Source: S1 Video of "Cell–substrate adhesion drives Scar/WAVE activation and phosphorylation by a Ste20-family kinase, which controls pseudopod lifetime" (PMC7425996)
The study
The authors work with Dictyostelium amoebae and mammalian cells. They ask how the Scar/WAVE complex, which drives actin protrusions such as pseudopods, is regulated and phosphorylated, and how this relates to the small GTPase Rac1.

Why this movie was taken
It accompanies tests in which Rac1 activity is blocked with the inhibitor EHT1864 (50 µM). The Dictyostelium cells express Pak-CRIB-mRFPmars2 (red), a marker that binds active Rac. It is a single red panel, labelled Pak-CRIB; although the caption title also mentions the Scar complex, no second channel is seen in the frames supplied. AiryScan confocal microscopy, 1 frame every 2 s, 37 frames; the printed clock (min:s) runs from 00:00 to 01:12. EHT1864 was added at frame 7 (14 s). The caption says cells were under agarose in a folate gradient; the methods describe cells in medium in chambered coverglasses, so the set-up is unsure. Several cells are in view, differing in brightness. No scale bar is seen.

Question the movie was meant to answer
Where is the Pak-CRIB marker in the cells, and what shape are the cells, before and after EHT1864 is added?

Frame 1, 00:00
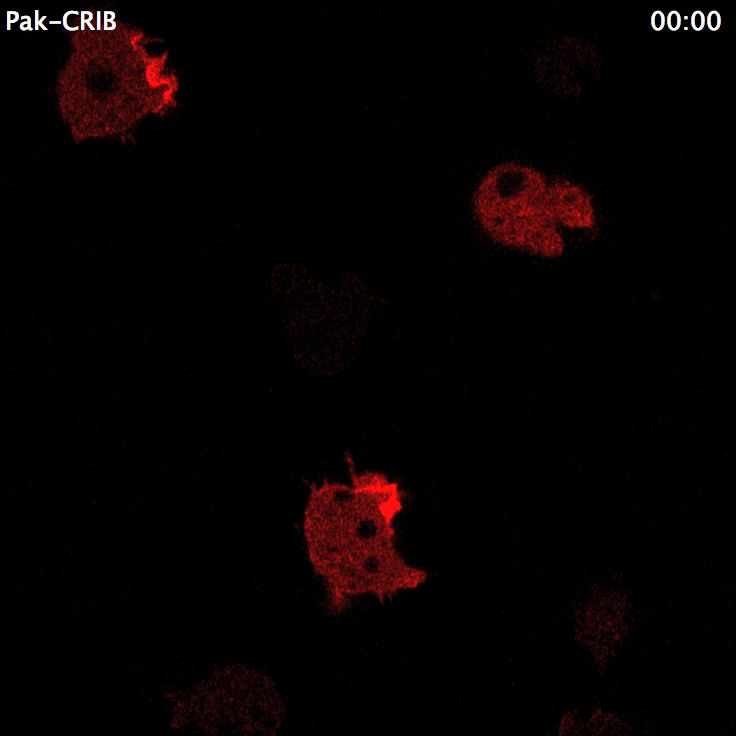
These Dictyostelium amoebae are running the Rac-driven actin machinery that pushes out pseudopods and ruffles, and at least two of them have active Rac concentrated on one side. From other work, exchange factors load Rac1 with GTP at the plasma membrane. Rac1-GTP binds the Scar/WAVE complex and helps switch it on, and Scar/WAVE then drives the Arp2/3 complex to build the branched actin that pushes the membrane out. Pak-CRIB binds GTP-loaded Rac, so it gathers where Rac is active at the membrane, while unbound probe fills the cytoplasm. EHT1864, which keeps Rac from its active state, will test how far the patches and the cell shape depend on that activity.

The drug is not yet in, so this is the baseline. In one cell, Pak-CRIB lines a jagged, ruffled edge; in the close-up cell, it is dense in a protrusion at one corner, while a blunt projection elsewhere and thin, filopodium-like spikes carry much less. Active Rac therefore marks only some protrusions. A third well-labelled cell is lobed but has mostly diffuse probe, so it may be between bursts of protrusion. Round voids are probably vacuoles or macropinosomes. Fainter cells probably express less probe or lie out of focus, so they say little about Rac.

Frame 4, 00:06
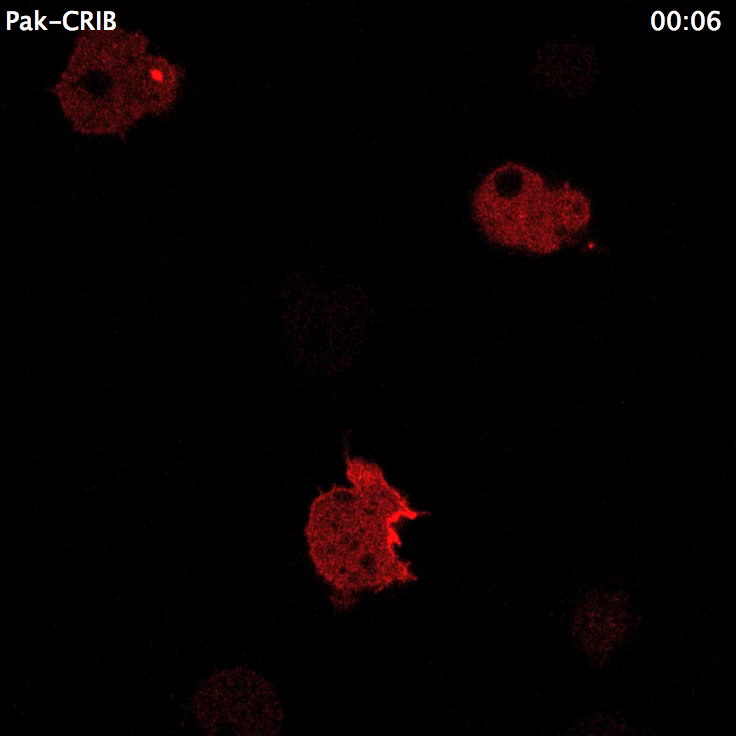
Still without drug, these amoebae turn active Rac over within seconds: old patches disperse while new ones form elsewhere on the membrane. In the close-up cell, the dense Pak-CRIB corner thins by 2 s to a membrane line and a small hook. By 6 s the probe lines the formerly smooth, hollow edge between the two projections, now jagged with new small points, while the older lobe beside it keeps its shape but has lost much of its enrichment. Rac activity thus seems to track active remodelling rather than protruded shape, probably through local GTP loading balanced by GTP hydrolysis.

In the ruffled cell, Pak-CRIB condenses from the edge into one compact spot inside a rounded lobe. This could be a ruffle folding back or a macropinocytic cup closing; one optical plane cannot decide. The third cell's notch fills in with little enrichment. Such rapid changes mean that losing one patch after EHT1864 would not by itself show inhibition; patches must also fail to re-form.

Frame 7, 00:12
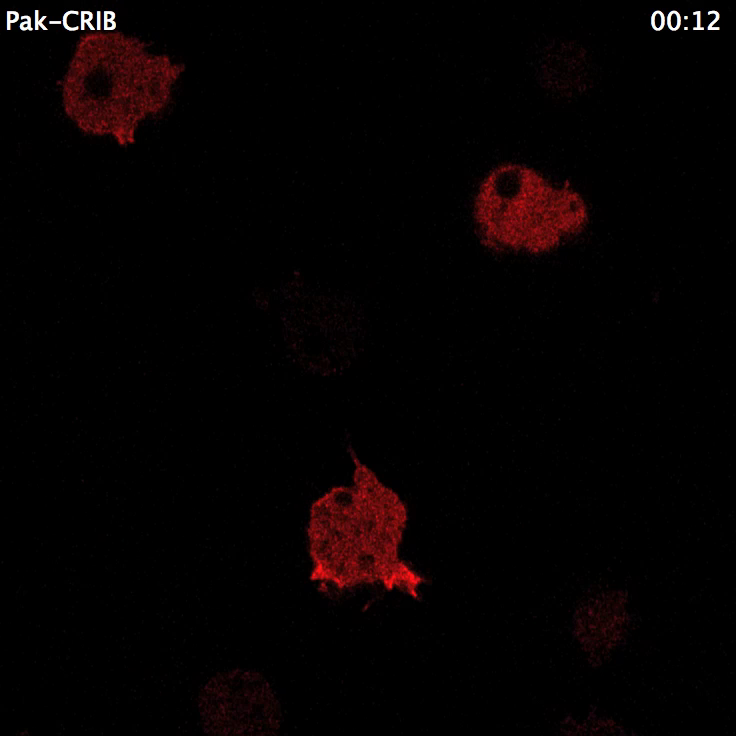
The undrugged amoebae keep switching Rac on at new sites as old ones shut down, and patches do re-form within seconds. In the close-up cell, Pak-CRIB thickens at the jagged hollow edge by 8 s, with a thin spike beyond it. By 10 s the margin has bulged past the probe-rich line, and by 12 s it is rounded and unenriched. The hollow probably filled by pseudopod growth or ruffle folding; no new vacuole is evident there. Meanwhile the neighbouring corner grows into a spiky, Pak-CRIB-rich protrusion, and a second patch appears across the same side of the cell by 12 s, so one cell can sustain two active sites. The older lobe, low in probe, narrows, as if losing its actin push.

The ruffled cell's compact spot is gone by 8 s, fitting a brief fold or movement out of plane; a small forked protrusion then grows elsewhere with modest enrichment. The third cell stays mostly diffuse. With EHT1864 due about now, this is the activity it must stop.

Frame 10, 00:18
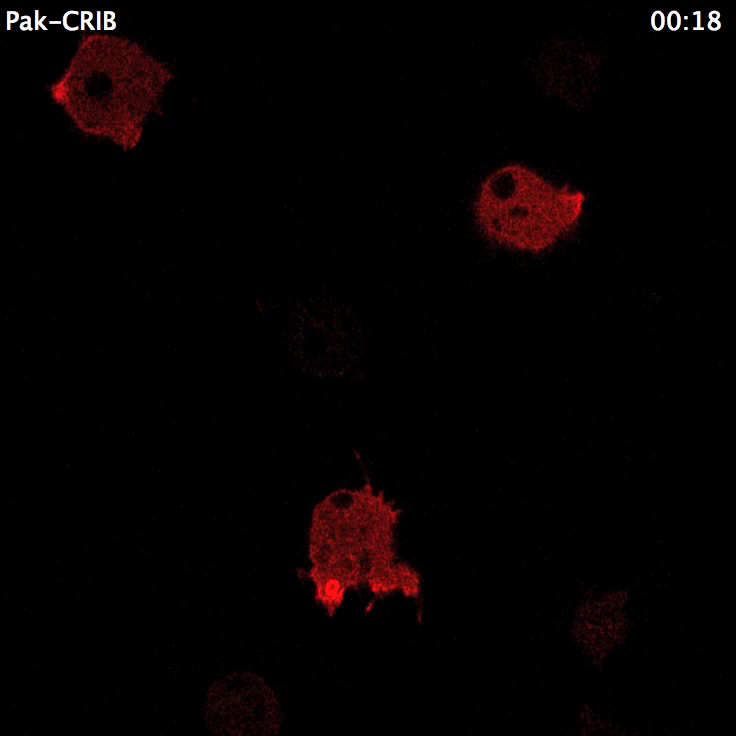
EHT1864 went in at 14 s, yet 4 s later these amoebae are still switching Rac on at new sites, so the drug has probably not yet reached or entered them in effective amounts. The third cell, mostly diffuse until now, gathers Pak-CRIB at the tip of its lobe by 16 s and sharpens it into a point by 18 s. The ruffled cell builds a fresh patch on the side opposite its earlier activity.

In the close-up cell, Pak-CRIB lines almost the whole active side at 14 s, then one corner curls into an intense ring around a dark centre, which tightens by 18 s. This is probably a macropinocytic cup closing, where Rac-driven actin would wrap membrane around fluid. The neighbouring patch fades while its protrusion persists, but similar losses occurred before the drug. The older, probe-poor lobe withdraws to little more than its thin spike.

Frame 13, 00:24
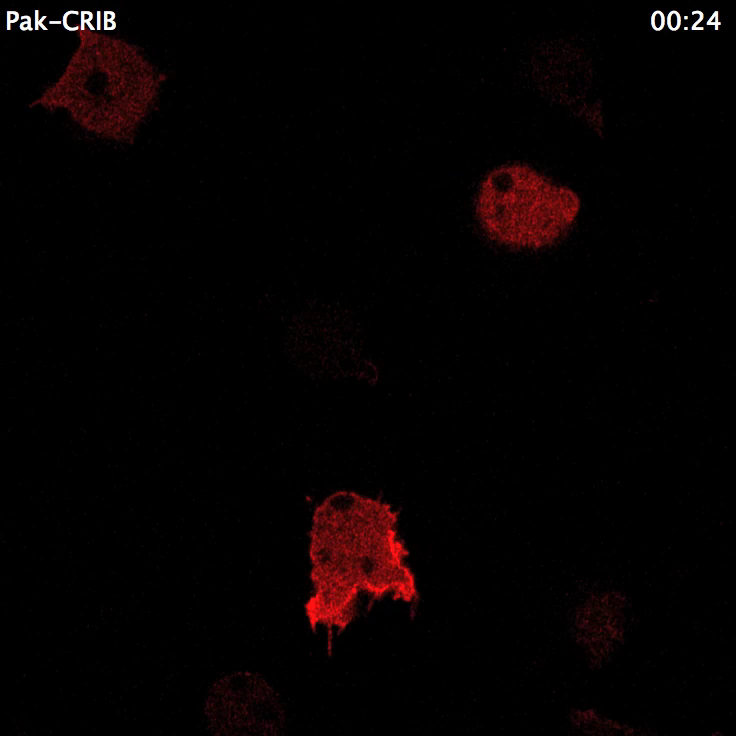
Ten seconds after EHT1864, the amoebae disagree: Rac is switching off at its sites in two cells but spreading in a third, so the drug is not yet blocking Rac across the field. In the ruffled cell, the fresh Pak-CRIB patch weakens from 20 s while its site draws out into a thin point; a second corner lights up at 20 s but also fades by 24 s. The third cell's patch fades and its tip rounds off by 24 s. Neither cell yet has a lasting replacement patch, which could be early inhibition, but pauses like this also occurred before the drug.

The close-up cell instead makes its broadest active zone so far. Its ring dims at 20 s and gives way by 22 s to a thick band along the lobe, and by 24 s Pak-CRIB lines the jagged active side and climbs the adjoining flank. With no clear new vacuole left behind, the ring may have been a ruffle fold or a cup that reopened, rather than the closing cup I favoured. Two faint cells also push out small protrusions, and one of these is a tail richer in probe than the cell body, so Rac and the protrusive machinery still work there.

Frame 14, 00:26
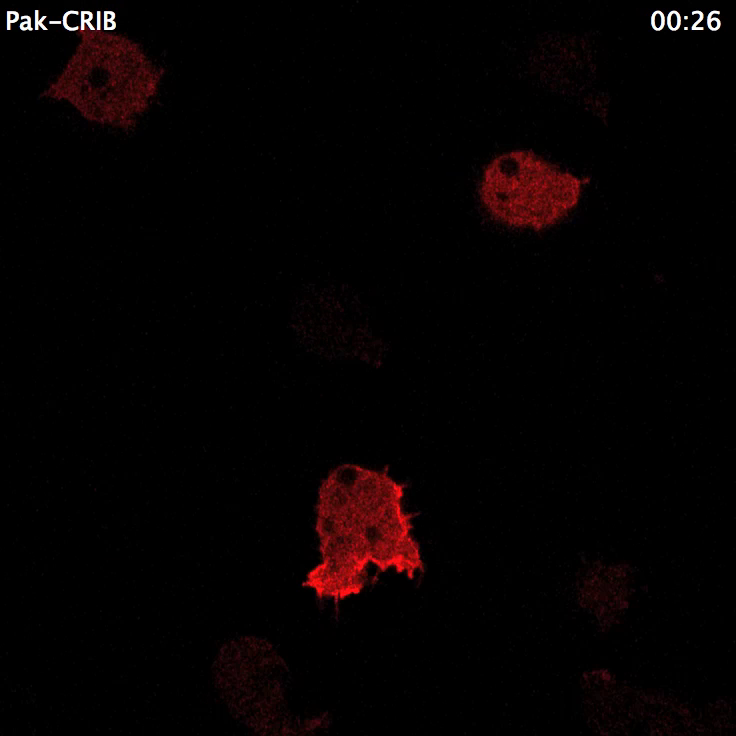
Twelve seconds after EHT1864, the close-up amoeba still holds active Rac along its broad protruding side, while the other two well-labelled cells still show no replacement patches. In the close-up cell, Pak-CRIB shifts to the outer rim of the lobe, which flares sideways into a point, and the thick flank patch spreads into a thinner line reaching farther from the lobe, with fine spikes beyond it. Rac is therefore being redistributed along the membrane rather than lost, probably because local GTP loading still outpaces inhibition there.

The third cell puts a short, thin spike on its rounded tip without a clear Pak-CRIB patch, and the ruffled cell's point shortens slightly. In other Dictyostelium work, VASP and the formin dDia2 build filopodia (PMC8352590), so a spike need not mean Scar/WAVE activity. Two patchless cells fit early inhibition, but a pause is still possible. All the cells jump together within this one 2 s interval, by different amounts in different parts of the field. That is a jolt to the chamber during scanning, perhaps from pipetting, and not migration.

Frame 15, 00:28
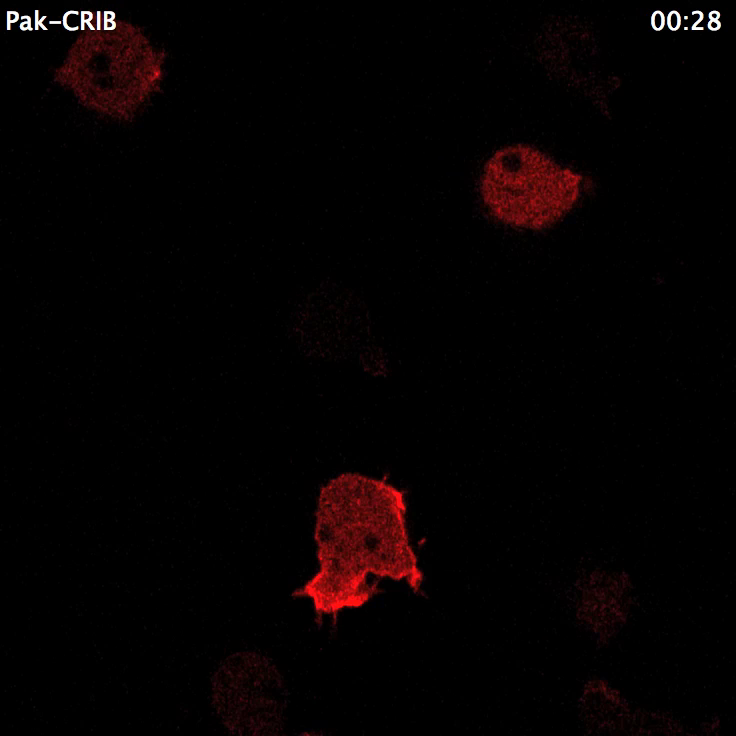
Fourteen seconds after EHT1864, these amoebae can still activate Rac at a new site. The ruffled cell, patchless in the last note, now gathers Pak-CRIB in a small, bright spot on the side opposite its shortening point, which weakens my suggestion of early inhibition there. The cell body has nonetheless rounded, so it may be making less protrusion overall. The third cell's tip shows only slight enrichment.

In the close-up cell, active Rac moves along the membrane without an overall loss: the strongly labelled area stays about the same as 2 s earlier. Pak-CRIB thickens around the lobe's rim and at the far shoulder, while the flank between smooths and the jagged inner margin becomes a thinner, smoother line. The far corner narrows into a hook, and the lobe's lateral point extends as a thin spike. The cell is probably concentrating its ruffling at two sites, much as it shifted activity between sites before the drug. The vacuole at the opposite end disappears, perhaps by contractile vacuole discharge or by leaving the focal plane.

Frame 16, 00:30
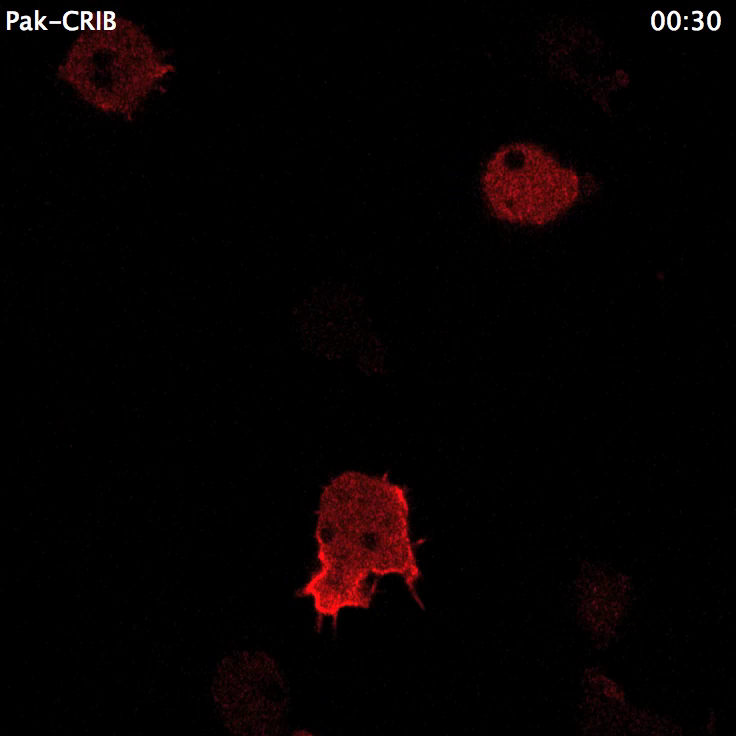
Sixteen seconds after EHT1864, the amoebae still respond differently, so there is no shared fall in active Rac yet. The close-up cell keeps nearly all of its strongly labelled membrane. Pak-CRIB thins along the lobe's inner rim but stays dense at its outer corners and runs up the neighbouring flank, while the shoulder patch narrows and the inner margin keeps a thin line. In the ruffled cell, the new spot draws out into a short, weaker but still probe-rich spike, and a faint enrichment starts along the adjacent edge. The third cell loses its slight tip enrichment as its outline smooths. One faint cell builds a new probe-rich knob on its protrusion, so Rac can still be switched on.

The close-up cell's hooked corner draws out into a long, straight spike. It could be a growing filopodium, or a retraction fibre left as the corner withdraws; the cell edge there barely moves, which favours growth, probably through formin and VASP. Ordinary turnover explains the rest; failure to rebuild patches would be the better sign of inhibition.

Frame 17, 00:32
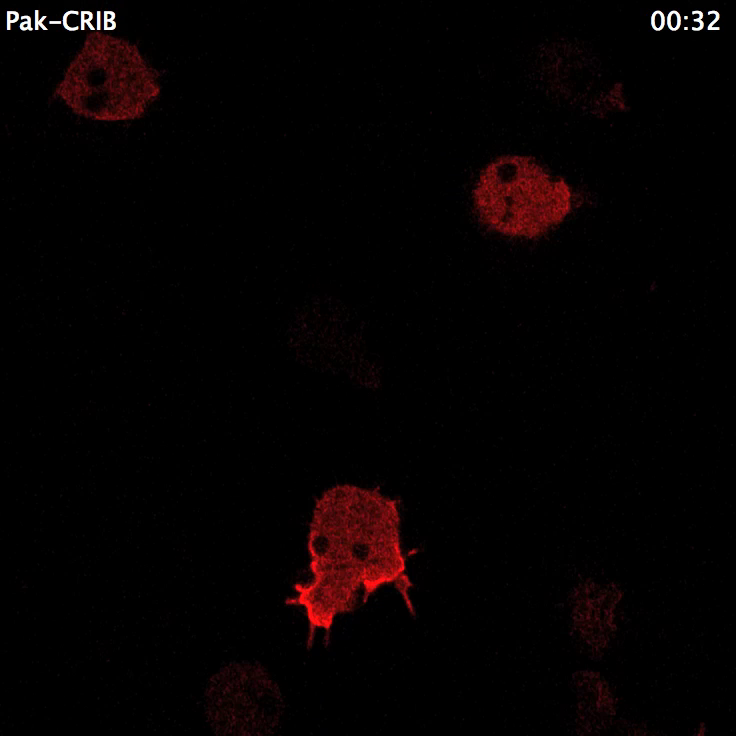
Eighteen seconds after EHT1864, the close-up amoeba is losing active Rac at some sites while still gaining it at another, so inhibition is partial at most. Its strongly labelled membrane falls by about a quarter in 2 s, the first clear drop there since the drug. The shoulder patch all but disappears, and the lobe's inner edge dims, leaving active Rac mainly at its outer corner and tip, among short spikes. Pak-CRIB nevertheless thickens into a dense band along the inner margin, which was only a thin line 2 s earlier.

At the far corner, the cell body now draws back slightly and its dense Pak-CRIB edge no longer includes the spike's base. The spike does not lengthen, so I would now give more weight to a retraction fibre than to the filopodial growth I favoured.

The ruffled cell loses most of its short spikes but keeps a weak spot at one corner and gains a thin Pak-CRIB line along the adjacent edge. The third cell's tip becomes slightly notched without a strong patch. One faint cell's probe-rich protrusion keeps enlarging, so the response remains uneven between cells.

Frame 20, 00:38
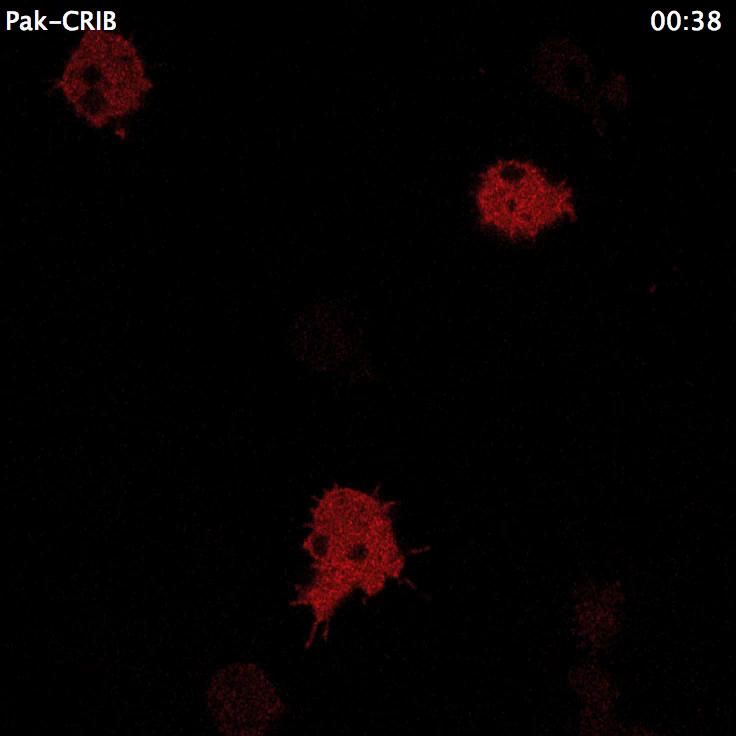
EHT1864 now appears to take hold: 20-24 s after addition, amoebae across the field lose their active-Rac patches together and build no replacements. In the close-up cell, Pak-CRIB still marks the lobe's outer corner and the inner margin at 34 s, falls sharply by 36 s and is nearly uniform by 38 s. The ruffled cell starts two small probe-rich points at 34 s that disperse by 36 s. A faint cell's patch, still growing at 34 s, collapses between 36 and 38 s. In other work, EHT1864 displaces the guanine nucleotide from Rac (PMC3442288), which would remove the GTP-bound form that Pak-CRIB recognises. The close-up cell's cytoplasm brightens slightly, which argues against bleaching, but the third cell brightens similarly with few patches to lose, so released probe cannot be the whole cause.

Shape follows: the lobe tapers and its ruffled edge collapses, as expected if Scar/WAVE no longer drives Arp2/3. Thin spikes persist, and more appear around the close-up and third cells. Some are probably filopodia and those at the shrinking lobe may be retraction fibres, though light from the empty medium also rises, so the focal plane may be nearing the substrate where spikes lie.

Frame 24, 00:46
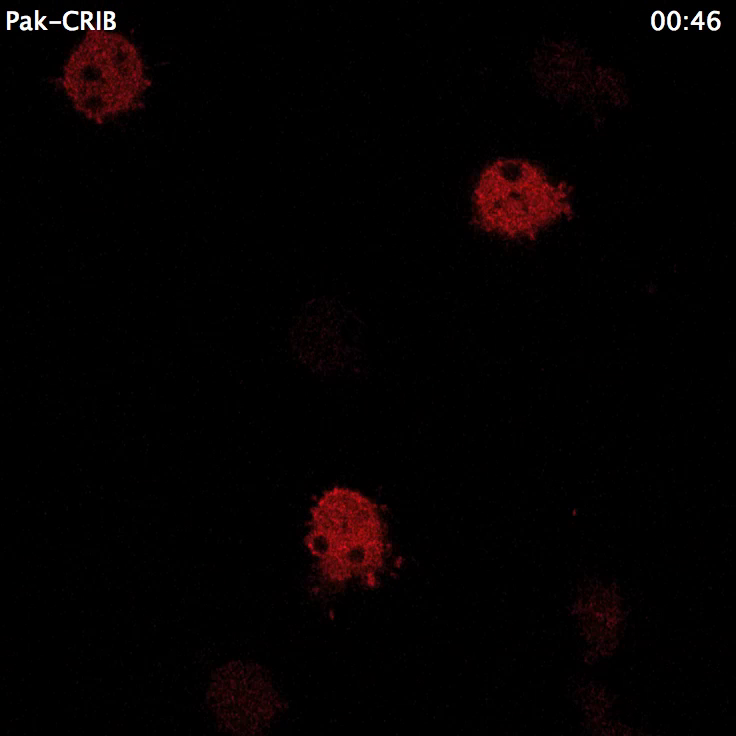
Twenty-four to 32 s after EHT1864, the amoebae are not rebuilding active-Rac patches. Before drug, the two active cells re-formed patches within 2-4 s, so this 8 s absence supports a sustained block. Pak-CRIB stays mostly cytoplasmic in all three well-labelled cells, with only a small bright knob at a corner of the close-up cell by 46 s, which could be residual active Rac or folded membrane. The faint cell's former patch also fades into its protrusion.

The close-up cell's lobe narrows until 42 s, then fades almost in place and is nearly gone by 46 s, while the other two bright cells hardly change in area. It is probably lifting out of the thin optical section as well as retracting under cortical tension, which branched actin no longer opposes. The long spikes also shorten or break into isolated spots, probably pieces crossing the focal plane. The ruffled cell becomes nearly round, with a few fine spikes. The third stays spiky, with forked points at its tip until 44 s and only slightly fewer by 46 s. In other Dictyostelium work, cells without Scar and WASP make excess dDia2 filopods in place of pseudopods (PMC5800805), and losing Rac input could tip the balance the same way here.

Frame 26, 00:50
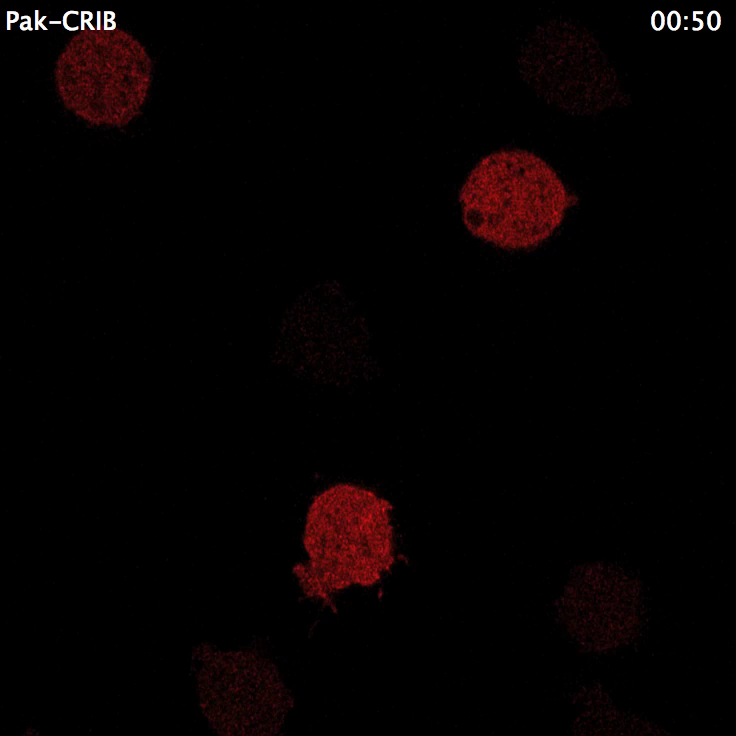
Thirty-two to 36 s after EHT1864, the amoebae still build no clear active-Rac patches, and their outlines look rounder and smoother. Pak-CRIB stays almost evenly spread through the cytoplasm. The ruffled cell is now a near-perfect disc, and the third loses its knobbly tip by 48 s, showing only a small nub at 50 s.

Much of this rounding is probably a change of view. Every cell, faint ones included, widens at once, the bright ones by 25-35% in 4 s, while vacuoles vanish or appear elsewhere and the glow from the empty medium disappears. The focal plane has therefore almost certainly risen from near the substrate toward the cells' wider middles; swelling would not remove the glow. Smoother edges are still what loss of Scar/WAVE-driven branched actin would give, but this step cannot show it. What it does show is that patches are absent at this level too, which strengthens the case for a block throughout the cell.

The close-up cell's lobe reappears as a short, spiky stub without enrichment, so its earlier disappearance was largely a matter of focus. Its thin spikes also persist, consistent with filopodia or retraction fibres that outlast Rac activity.

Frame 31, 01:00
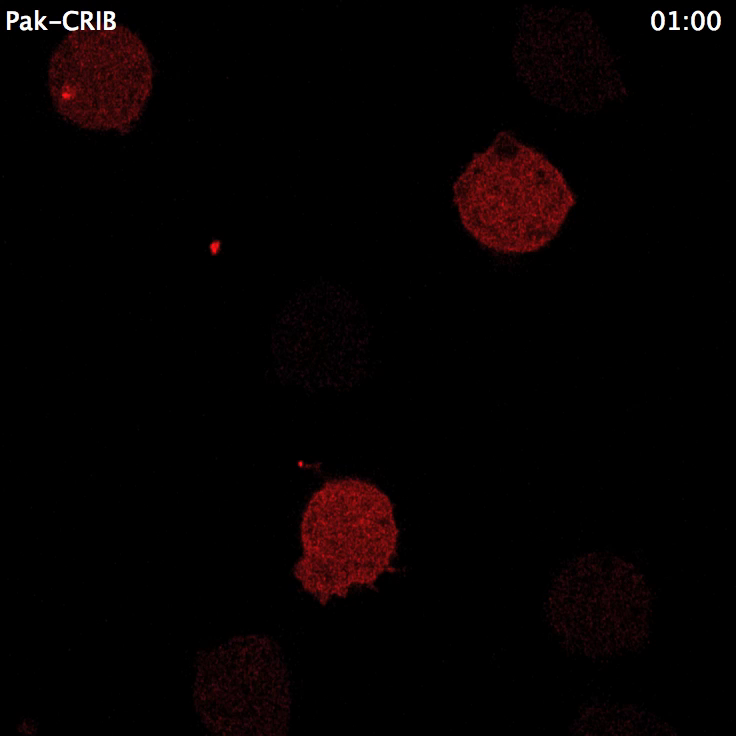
Thirty-eight to 46 s after EHT1864, the Rac block holds: no amoeba builds a broad Pak-CRIB patch, where before drug the active cells filled each gap within seconds. Probe stays spread through the cytoplasm, and the close-up cell's remaining lobe becomes a blunt bulge with short stubs in place of its long spikes. Retraction would do this, but outlines keep widening until about 56 s, so spikes near the substrate may have left the focal plane.

The third cell shows a small bump at 52 s, which by 54 s is a probe-poor pocket with a thin rim, and the pocket keeps this form to 60 s while the edge beside it fills out into a pointed corner. No dense patch precedes it. It is probably a vacuole pushing at the surface or a bleb, though a weak cup is possible, and since the plane was still moving it may have come into view rather than grown.

The ruffled cell's bright spot at 60 s is doubtful as active Rac, because similarly bright particles appear away from any cell.

